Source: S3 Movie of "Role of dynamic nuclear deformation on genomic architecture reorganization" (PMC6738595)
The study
The authors ask how the spatial arrangement of the genome inside the nucleus changes during cell differentiation. Their cultured model is mouse embryonic stem cells lacking both the lamin B receptor and lamin A/C (Lbr/LamA double knockout, DKO), proteins that tether heterochromatin to the nuclear envelope. The cells are turned into neural stem cells and then into post-mitotic neurons.

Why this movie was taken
It is the third of three long-term examples of untreated DKO cells, filmed from 3 days after neuronal differentiation was induced. DNA is stained with SiR-Hoechst (grey); chromocenters are clusters of highly condensed centromeric heterochromatin. Single panel; each frame is a maximum projection of 25 confocal planes 0.5 µm apart, every 30 min for about 44 h (clock in h:min). The nucleus was re-centred in each frame, so travel of the cell across the dish is not shown. The paper notes cellular debris in stills from these movies. Scale bar 10 µm.

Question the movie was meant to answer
What, if anything, happens to the nucleus and its chromocenters over this period?

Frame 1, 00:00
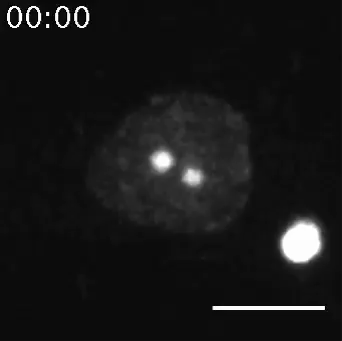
This nucleus belongs to a mouse cell three days into neuronal differentiation. Mouse centromeres are flanked by AT-rich satellite DNA, which SiR-Hoechst stains strongly; this DNA, packed as constitutive heterochromatin, gathers from several chromosomes into chromocenters. In most nuclei, the lamin B receptor and lamin A hold heterochromatin against the nuclear envelope; mouse rod photoreceptors lack both, and their heterochromatin moves to the centre while chromocenters become fewer [PMC10600220]. Without these tethers, the self-attraction of heterochromatin can dominate. The movie tests whether this untethered nucleus rearranges its chromocenters, and perhaps its shape, over about two days.

At the start, the cell is in interphase: its chromatin fills a smooth, rounded nucleus about 14 by 12 µm, with no condensed chromosomes. Satellite heterochromatin is already concentrated in two compact chromocenters, each about 2 µm across and roughly 3 µm apart, near the middle of the projected nucleus. So few foci suggests that earlier clustering has probably occurred, though this was not filmed. The projection hides depth, so either could still touch the upper or lower envelope. The remaining chromatin is faint and finely mottled, with no continuous dense rim. The intensely stained 3.5 µm ball outside is probably a condensed fragment of a dead cell.

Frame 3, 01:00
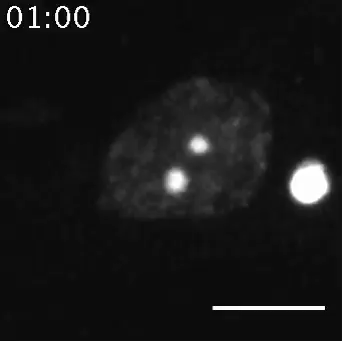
The two chromocenters stay separate while the nucleus around them reorients and changes shape. Their centres are about 3.1 µm apart at the start, 3.4 µm at 00:30 and 3.8 µm at 01:00, so there is no approach yet. A small projected increase like this could come from the pair tilting in depth.

If the larger chromocenter is the same body throughout, the pair swings by roughly 100° and then by more than 150°. With 30 min between images, its direction and identity are uncertain. Such a swing suggests that the whole nucleus turns, probably driven by cytoskeletal motors pulling on the envelope, rather than each chromocenter crossing the chromatin alone. The envelope also deforms: the nucleus goes from rounded to oval, then to an asymmetric form with a flattened side and a tapered corner. Lamin A/C normally stiffens the envelope, so its loss probably makes this nucleus easier to deform. Such movement could stir the chromatin, but no fusion is visible.

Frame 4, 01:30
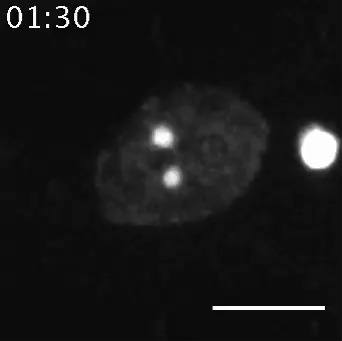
The chromocenters stay apart: their centres are about 3.7 µm apart, essentially the same as at 01:00, so fusion has not advanced. The pair has turned again, by roughly 130° if the larger body is the same one, or by only about 45° if depth or focus has swapped their apparent sizes. The nucleus keeps nearly the same long axis, but its tapered corner has rounded off and a shallow indentation has formed along one flank. This suggests that the nuclear contents turn while the surrounding cytoskeleton sets the outline of a soft envelope, though 30-min sampling cannot prove it.

The pair now lies slightly off-centre, with the larger chromocenter nearer the indented flank. Between the two is a small, DNA-poor gap, and a faint dark ring lies elsewhere in the nucleus. Either could mark a nucleolus, which excludes most DNA and often borders chromocenters. A nucleolus could help hold the pair apart, but nothing here labels one.

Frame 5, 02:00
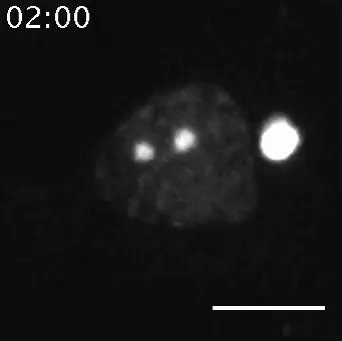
The two chromocenters again turn as a pair without approaching: their centres remain about 3.7 to 3.8 µm apart, while the line joining them swings by nearly 90°. The direction is ambiguous, because swapping the two identities gives a turn of similar size the other way. A steady spacing through a large swing fits rotation of the nucleus or its contents better than two independent movements, though depth is hidden.

The soft envelope also changes again: the flank indentation has smoothed out, one end has narrowed, and the opposite and lower sides have flattened. Changing cytoskeletal forces could produce both the turning and the reshaping. The dead-cell fragment is now within about 1 µm of the projected nucleus; because the nucleus is re-centred, either could have moved, and contact is not established.

The DNA-poor gap between the chromocenters is no longer distinct, which weakens the earlier suggestion of a nucleolus holding them apart.

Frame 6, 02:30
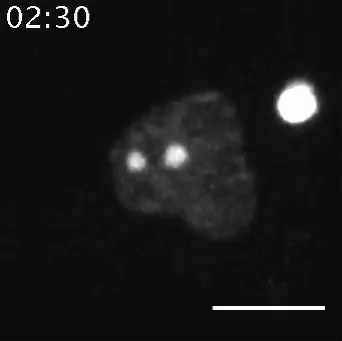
The nucleus keeps changing shape, but its chromocenters have almost stopped turning. The line joining them shifts by only about 8°, and their centres are about 3.6 µm apart against 3.7 to 3.8 µm before, too small a difference to count as an approach. With so little turning, the larger and smaller bodies can be matched with more confidence this time.

Meanwhile the narrowed end has pulled in and rounded off, bringing the envelope to within roughly 1 µm of the smaller chromocenter in projection. A notch now divides the lower side into two broad lobes. Large reshaping with little rotation suggests that the two need not go together, although both could come from changing cytoskeletal forces on a soft, lamin A/C-deficient envelope.

A short, denser strip lies along one edge, perhaps a fold seen edge-on or a local patch of peripheral chromatin. The dead-cell fragment is now nearly 4 µm away, so lasting attachment to this cell's nuclear region is unlikely.

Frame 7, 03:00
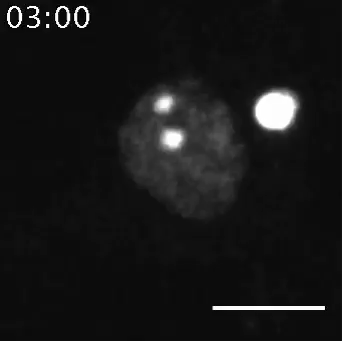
The nucleus turns again and rounds up, with its two chromocenters still separate. The line joining them swings by roughly 85°, or about 95° the other way if their identities are swapped. Their centres are now about 3.2 µm apart against 3.6 µm, which is still within the 3.1 to 3.8 µm range seen since the start and could be a tilt in depth, so it is not evidence of approach.

The smaller chromocenter again lies close to the envelope, with the larger one deeper inside, as at 02:30. Keeping that arrangement through the swing favours the whole nucleus turning over the chromocenters moving independently.

The notch has almost flattened and the dense edge strip has gone, so both were transient; the strip was more likely a fold than stable peripheral heterochromatin. Changing cytoskeletal forces probably let the soft envelope relax. A DNA-poor area is again visible beside and between the chromocenters, so a nucleolus there remains possible but unproven.

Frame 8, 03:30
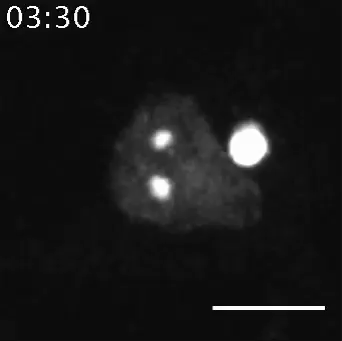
The soft nucleus is drawn into a roughly triangular form, and its chromocenters lie farther apart than at any earlier time: about 4.3 µm between centres, against 3.2 µm at 03:00. The line joining them turns by only about 15° if the larger body is the same one, so in-plane rotation has slowed again. Either the pair has levelled out from a tilt in depth, or the deforming chromatin has carried them apart. Neither is a step toward fusion.

The smaller chromocenter is no longer near the projected envelope, which now extends well beyond it. This suggests that it was not firmly anchored there, although a tilt could also explain it.

The flank facing the dead-cell fragment has become concave, with a lobe spreading past it, and the two almost touch in projection. The fragment may be pressing on the envelope, but cytoskeletal pulling could make the same shape. Its return makes my 02:30 doubt about a lasting association less secure.

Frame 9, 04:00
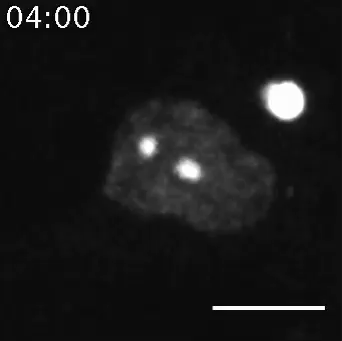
The chromocenters keep their wide spacing while the nucleus turns and stretches: their centres are about 4.2 µm apart, against 4.3 µm at 03:30. Projection can shorten a distance but not lengthen it, so they are truly at least this far apart, and fusion has not advanced. The line joining them swings by about 60° if the larger body is the same one, or about 120° the other way if not. The larger now sits near the middle of the projected nucleus and the smaller to one side.

The triangular outline has become an elongated, two-lobed form about 15 µm long. The dead-cell fragment is again about 3.5 µm away, yet a shallow concavity remains on the flank it faced and another has formed on the opposite flank. The fragment need not cause this shape; cytoskeletal forces on the soft envelope are the likelier source, though a slowly relaxing dent could explain the first concavity. Lasting attachment again looks unlikely.

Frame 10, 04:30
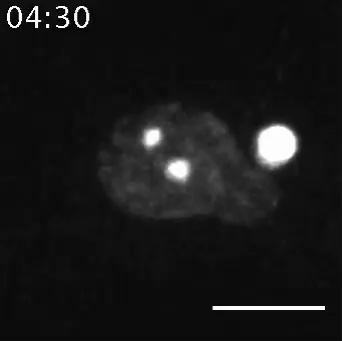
The nucleus pinches into a large rounded body and a smaller, fainter lobe, with both chromocenters in the larger part. Their centres are about 3.7 µm apart against 4.2 µm. That returns them to the earlier range, and a tilt in depth could account for it, so it is not evidence of approach. The line joining them turns by only about 20° if the larger body is the same one, so reshaping again outpaces in-plane rotation.

The shallow concavity near the dead-cell fragment has deepened into a waist. A faint denser band crosses the nucleus there, and another lines the lower edge; both are probably folds of the soft envelope or overlapping chromatin. The lobe lacks a chromocenter and continues from the 04:00 outline, so a second nucleus is unlikely.

The fragment again almost touches the lobe in projection, as at 03:30. My 04:00 doubt about attachment was too firm: a loose tether or local pressure remains possible, alongside cytoskeletal squeezing.

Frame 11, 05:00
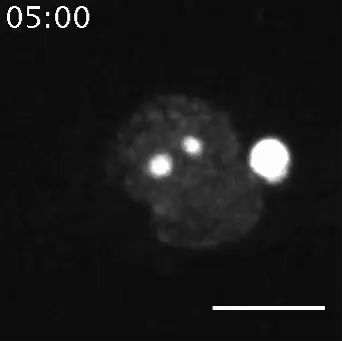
The nucleus partly relaxes its pinch while its two chromocenters swing round together, still separate. The line joining them turns by roughly 95° if the larger body is the same one, or about 85° the other way if not. Their centres are about 3.4 µm apart against 3.7 µm, within the earlier range and explicable by tilt, so this is not evidence of approach.

The small lobe has broadened into a wide, chromocenter-free half, leaving shallower indentations on both flanks. The lobes' axis turns by only about 45°, so the nuclear contents probably turned partly independently of the outline, as suggested at 01:30. The crossing band has faded and the chromatin runs continuously between the lobes. This supports a single nucleus and a transient fold, probably relaxing as cytoskeletal forces changed.

The dead-cell fragment remains beside one indentation, almost touching it in projection. That keeps local pressure or a loose tether possible, but the opposite indentation needs another cause.

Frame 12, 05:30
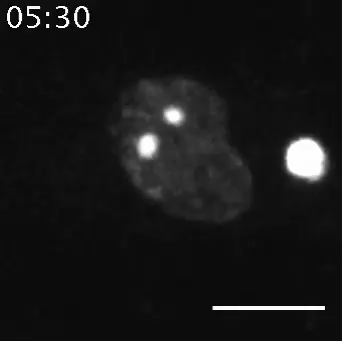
The nucleus keeps relaxing from its pinch into a bean shape about 15 µm long, with both chromocenters still in one half and still separate. Their centres are about 3.5 µm apart against 3.4 µm. The line joining them turns by only about 15 to 20° if the larger body is the same one, so the fast swing seen at 05:00 has not continued.

The flank away from the dead-cell fragment has lost its indentation, leaving a small denser patch near that edge, perhaps a remaining fold. The opposite indentation persists although the fragment is now more than 3 µm away. Continuous pressure from the fragment is therefore not needed to hold that shape; cytoskeletal forces or slow relaxation of the soft envelope are likelier.

The larger chromocenter looks slightly elongated and lies closer to the envelope in projection. Movement during the stack, tilt or mild deformation could explain its shape, so it does not show splitting or renewed tethering.

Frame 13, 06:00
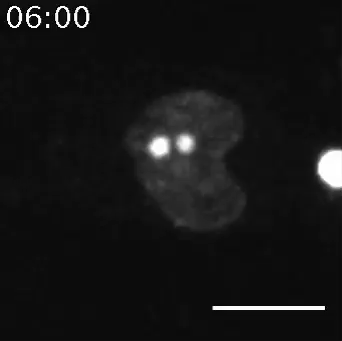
The two chromocenters now lie closer than at any earlier time, though they remain separate: their centres are about 2.3 µm apart against 3.5 µm, with a narrow, dimmer gap of chromatin between them. This is the first spacing clearly below the earlier range of 3.1 to 4.3 µm. It may be a real approach, as chromatin deforms and carries the pair together, but a depth difference of about 2.6 µm could produce the same shortening in projection. The next frames must show whether it lasts. The line joining them turns by about 40° if the larger body is the same one. That body looks round again, so its elongation was transient.

The nucleus shortens into a kidney shape as its indentation deepens, although the dead-cell fragment has moved to more than 6 µm away. This argues against local pressure and corrects my 05:30 suggestion of slow relaxation: active cytoskeletal force, perhaps around the centrosome, is likelier.

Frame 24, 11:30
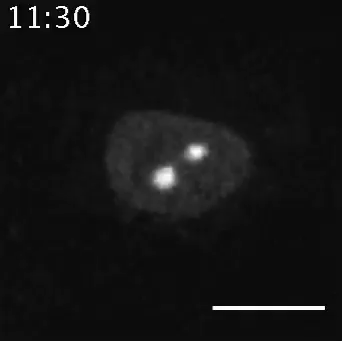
The two chromocenters repeatedly overlap in projection and part again without fusing, while the nucleus draws in sharply. Their spacing is about 1.3 µm at 07:00, 1.8 µm at 08:00 and 1.6 µm at 10:00, but each overlap lasts for a single image: they are 2.9 µm apart at 07:30, 3.3 µm at 08:30, 3.7 µm at 10:30 and 3.6 µm now. The 06:00 shortening was therefore not the start of a lasting approach. Either the pair tilted in depth, which would need an offset of about 3.4 µm at the closest view, or the bodies touched and parted. If they touched, removing the tethers was not enough for immediate coalescence; surrounding chromatin may resist it. The joining line often jumps by more than 100° between images, so neither a steady turn nor a reversal can be read from it.

Meanwhile the projected nucleus shrinks from about 98 µm² at 06:00 to 74 µm² at 06:30 and 66 µm² at 07:30, passing through a multilobed form at 07:00, then spreads again to about 100 µm² by 10:30 and stays broadly ovoid. A volume loss and regain this fast is unlikely; the cell probably rounded up and respread, making the nucleus taller and then flatter, though height is hidden in the projection. Strong notching has eased since then.

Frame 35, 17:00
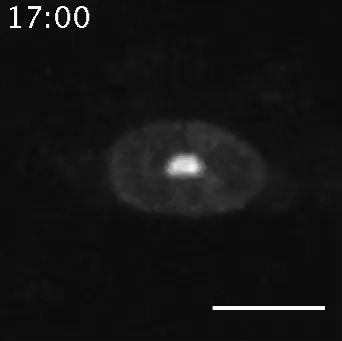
The two chromocenters have come together and now form one joined-looking, elongated body, which may be the start of fusion. They vary between about 2.6 and 3.7 µm apart from 12:00 to 13:30, then stay at 2.8 to 3.0 µm from 14:00 to 15:00. By 15:30 no gap remains, and at 17:00 the body is about 3.4 by 2.1 µm. Untethered chromocenters could merge slowly once satellite heterochromatin touches, because its self-attraction must displace intervening chromatin.

Fusion is not yet shown: at a 3.6 µm true spacing, a depth offset of about 3.3 µm could also make them overlap, and the overlaps at 07:00, 08:00 and 10:00 each reversed within 30 min. This one has lasted through four successive images, while the long axis turns by about 175° in one direction (clockwise in this view, taking the shorter turn between images) without a gap reopening, which fits attached bodies better. Rounding and lasting union would strengthen the case.

The nucleus stays a smooth, convex oval, even with the dead-cell fragment about 2 µm away at 14:00, but it narrows at the moment of contact. Its projected area falls from about 102 µm² at 14:00 to 79 µm² at 15:30, when it is only 8 µm wide, and returns to 101 µm² by 16:30. Mild squeezing could have helped push the pair together, although a change in nuclear height or tilt is also possible.

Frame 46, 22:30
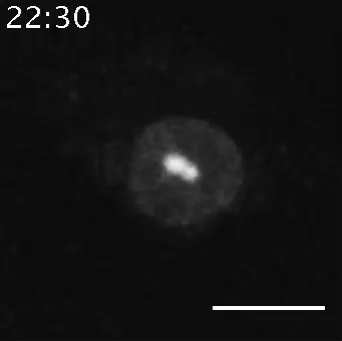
The two chromocenters now appear lastingly attached, but they have not yet fused into one round mass. They stay joined in every view since 15:30, whereas each earlier overlap lasted a single image. Turning within the image plane would not by itself expose a gap between bodies stacked in depth, but the body also lengthens and shortens as it tilts, and no gap opens even in its longest views. The stacking explanation is therefore now unlikely. Its long axis continues the clockwise turn, by about 160° from 17:00 to 21:30 if the shorter turn is taken between images, so a sustained rotation of the nucleus or its contents fits better than random jitter. It then shifts irregularly.

The apparent compaction to about 2.6 by 2.2 µm at 20:30 was not completed fusion. By 21:30 the body is long again, and at 22:30 it is about 3.6 µm long, with unequal lobes, a bright bridge and a slight waist. The pair was probably tilted end-on, though partial pulling apart is possible. Satellite heterochromatin probably coalesces slowly because its polymer-like chromatin is viscous and constrained.

Meanwhile the nucleus rounds from about 15 by 8.7 µm to 10.6 by 9.8 µm. Reduced stretching or reorientation could cause this; the smaller projected area does not prove a loss of volume.

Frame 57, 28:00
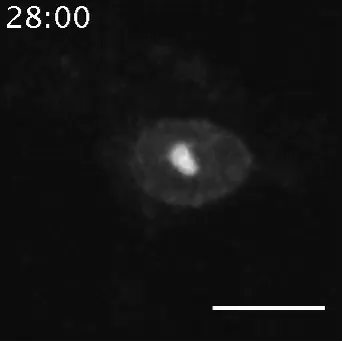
The joined chromocenters are probably coalescing slowly into a single body. At 23:30 two lobes are still visible along a body about 3.6 µm long. From 24:00 to 24:30 the waist is no longer distinct, and at 28:00 the body is a continuous wedge about 3.2 by 2.1 µm. The nearly round form at 25:00 (about 2.6 by 2.3 µm) lengthens again by 26:00, so it was probably an end-on view rather than completed rounding. Twelve hours of union through changing orientations makes lasting attachment convincing. Full fusion is less certain, because tilt and limited resolution can hide a waist. Self-attraction of satellite heterochromatin probably drives the merger, while chromatin viscosity and chromosome connections slow it.

A denser arc at the nuclear edge, perhaps a fold or peripheral chromatin, travels clockwise by about 220° between 24:00 and 27:00, roughly 75° per hour. If it is one structure, the nucleus is rotating. The chromocenter's long axis does not follow, changing little over the same time. The body may lie partly end-on, close to the axis of rotation, which its short form supports; alternatively the envelope turns partly independently of the interior.

The body stays near the middle of the projected nucleus, well away from its outline, as expected without peripheral tethers. The nucleus narrows from nearly round to an oval of about 11 by 8 µm with one tapered end, suggesting that cytoskeletal forces still deform the soft envelope, but only mildly.

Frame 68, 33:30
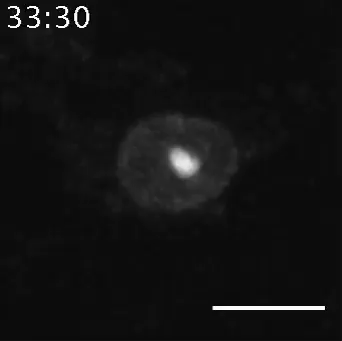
The two former chromocenters now behave as one body, so coalescence looks well advanced, though the mass has not become round. No waist or gap reappears even when it lies lengthwise at 29:30, 31:00, 31:30 and now, when it is about 3.1 to 3.4 µm long and 2.0 to 2.2 µm wide. At 22:30 it was about 3.6 µm long and visibly two-lobed. The stubbier form at 30:00 is again probably a tilted view.

Its length has barely changed since 28:00, so rounding is slow or stalled. Satellite self-attraction would favour a sphere, but cross-linked heterochromatin and chromosome arms running out into the surrounding chromatin probably resist flow.

The body turns irregularly until 31:00. It then makes about half a turn clockwise by 33:30, in steps of roughly 40 to 75° with one small back-swing at 32:00, which is why its axis again lies near its 28:00 direction. A net turn one way, the same way as in earlier hours, points to a persistent torque on the nucleus, probably from microtubule motors, rather than to aimless jostling. The nucleus loses its tapered end and remains a smooth oval of about 11 by 9 µm, suggesting little strong squeezing.

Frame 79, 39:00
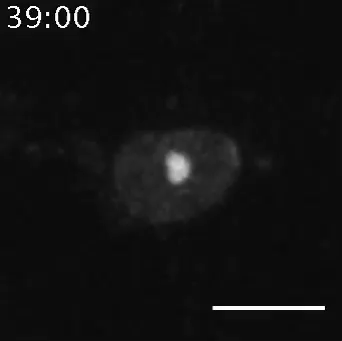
The fused chromocenter stays a single, slightly elongated body near the middle of the projected nucleus while the whole nucleus rotates. The body keeps a length of about 2.9 to 3.3 µm and a width of 2.0 to 2.2 µm through several orientations, with no gap or lasting waist. Coalescence therefore holds, but rounding appears stalled, probably because chromosome arms and cross-linked heterochromatin resist flow.

From 35:00 to 39:00 its long axis turns steadily clockwise by about 220°. Over the same four hours a denser patch at the nuclear edge, perhaps a fold or peripheral chromatin, travels clockwise by about 215° and keeps a nearly fixed angle to the body. Envelope and interior are therefore turning together, at roughly 55° per hour. This favours whole-nucleus rotation here over the partly independent turning suggested at 05:00. Microtubule motors are the likely drivers: in mouse cerebellar granule neurons, kinesin-1 generates nuclear rotation, and loss of the motor adaptor Nesprin-2 reduces it [PMC11310688]. No motor is labelled here.

The nucleus is nearly round at 36:00, then lengthens into a mildly tapered oval of about 12 by 8 µm, so its soft envelope is still being deformed gently.

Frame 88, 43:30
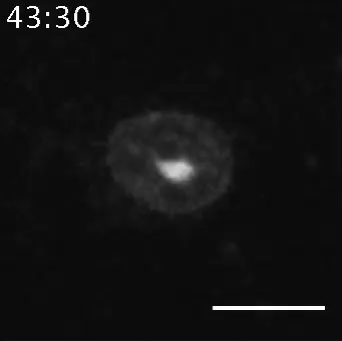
The fused chromocenter persists to the end of the movie as one off-round body within a turning nucleus. Between 39:00 and 41:00 its long axis swings about 125° while the denser edge patch travels the same way by about 130°. This strengthens the case for whole-nucleus rotation, at roughly 60° per hour. The axis continues to about 42:00, then probably swings back about 60° by 43:30, though the patch is no longer clear enough to confirm a reversal.

The body is now a wedge about 3.4 by 2.0 µm, with one tip drawn out. Chromosome arms may be pulling on it, and rounding still appears stalled. A DNA-poor area beside it could be a nucleolus.

The nucleus stays a smooth oval of about 11 by 9 µm. Two chromocenters have thus become one over about two days. Loss of tethering probably permits this, but one cell without a tethered control cannot prove it.

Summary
Constitutive heterochromatin attracts itself and normally competes with tethers to the nuclear envelope. In this differentiating cell, which lacks Lbr and lamin A/C, two chromocenters became one in an interphase nucleus that turned and changed shape. From 00:00 to 05:30 they stayed 3.1 to 4.3 µm apart while the soft nucleus was stretched, notched and pinched, probably by cytoskeletal forces. The nucleus then drew in sharply, to about half its 05:00 projected area by 07:30, and spread again by 10:30. The chromocenters overlapped in projection at 07:00, 08:00 and 10:00, each time for one image only, and were about 3.6 µm apart at 11:30. They came closer from 14:00, showed no gap from 15:30, and stayed joined through many orientations. At 22:30 the body still had two lobes. The waist was indistinct from about 24:00, and by 29:30 to 33:30 the body looked continuous even when lying lengthwise. From 35:00 to 42:00 the nucleus, body and edge patch together made slightly more than one full turn. The body stayed off-round, about 3.3 by 2.0 µm at 43:30, near the middle of a smooth nucleus. Chromatin connections probably slowed its rounding.

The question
The movie answers partly. It shows clearly that the nucleus deforms and turns repeatedly (00:00 to 07:00, including the pinch at 04:30 and its relaxation at 05:00), and that it later becomes a smooth oval that keeps rotating. Two chromocenters become one lasting body: separate at 00:00, 03:00 and 05:00, joined from 15:30, two-lobed at 22:30 and continuous at 43:30. Union is convincing; complete internal mixing is not shown, because projection and resolution could hide a boundary. Strong deformation came mostly before union, and the nucleus narrowed briefly at the moment of contact, so deformation may have helped bring the pair together, but this order does not prove cause. The two companion DKO cells differ: in one, two large chromocenter clusters joined around 19:30 to 21:00 and one dominant body remained, while the other still had several chromocenters at the end. Without a tethered or force-inhibited control, deformation, rotation and lost tethering cannot be separated.

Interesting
1. Close approach did not guarantee union. Three overlaps between 07:00 and 10:00 each reversed within 30 min, whereas the 15:30 union lasted. Intervening chromatin or a nucleolus might block coalescence, or the earlier overlaps were only in depth. Confidence is low. Three-dimensional distances at 1 to 2 min intervals, with satellite DNA and nucleolar labels, would decide.

2. The projected nuclear area did not fall gradually. It dropped from about 128 µm² at 05:00 to 66 µm² at 07:30, recovered to about 100 µm² by 10:30, dipped again to 79 µm² at 15:30, as the chromocenters joined, and was about 70 to 90 µm² after 23:00. Fast recovery suggests changes in nuclear height, perhaps as the cell rounds up and respreads, more than in volume. The areas are fairly certain; the cause is unknown. Nuclear volume, cell outline and neuronal markers, with sparsely imaged controls, would test it.

3. Nuclear rotation had a persistent direction. From 35:00 to 42:00 the edge patch and the fused body turned clockwise together by about 390 to 400°, near 55° per hour, and the body turned the same way from 15:30 to 21:30 and from 31:00 to 33:30. From 24:00 to 27:00, however, an edge patch moved about 220° while the body's axis hardly changed, so the body lay near the rotation axis or the envelope slipped past the interior. Confidence is high for whole-nucleus rotation late, moderate earlier, and low for mechanism. Kinesin-1 drives nuclear rotation in cerebellar granule neurons [PMC11310688]. Labelling the envelope and centrosome, then inhibiting kinesin-1 or dynein or disrupting LINC complexes, would test this and whether rotation affects merging.

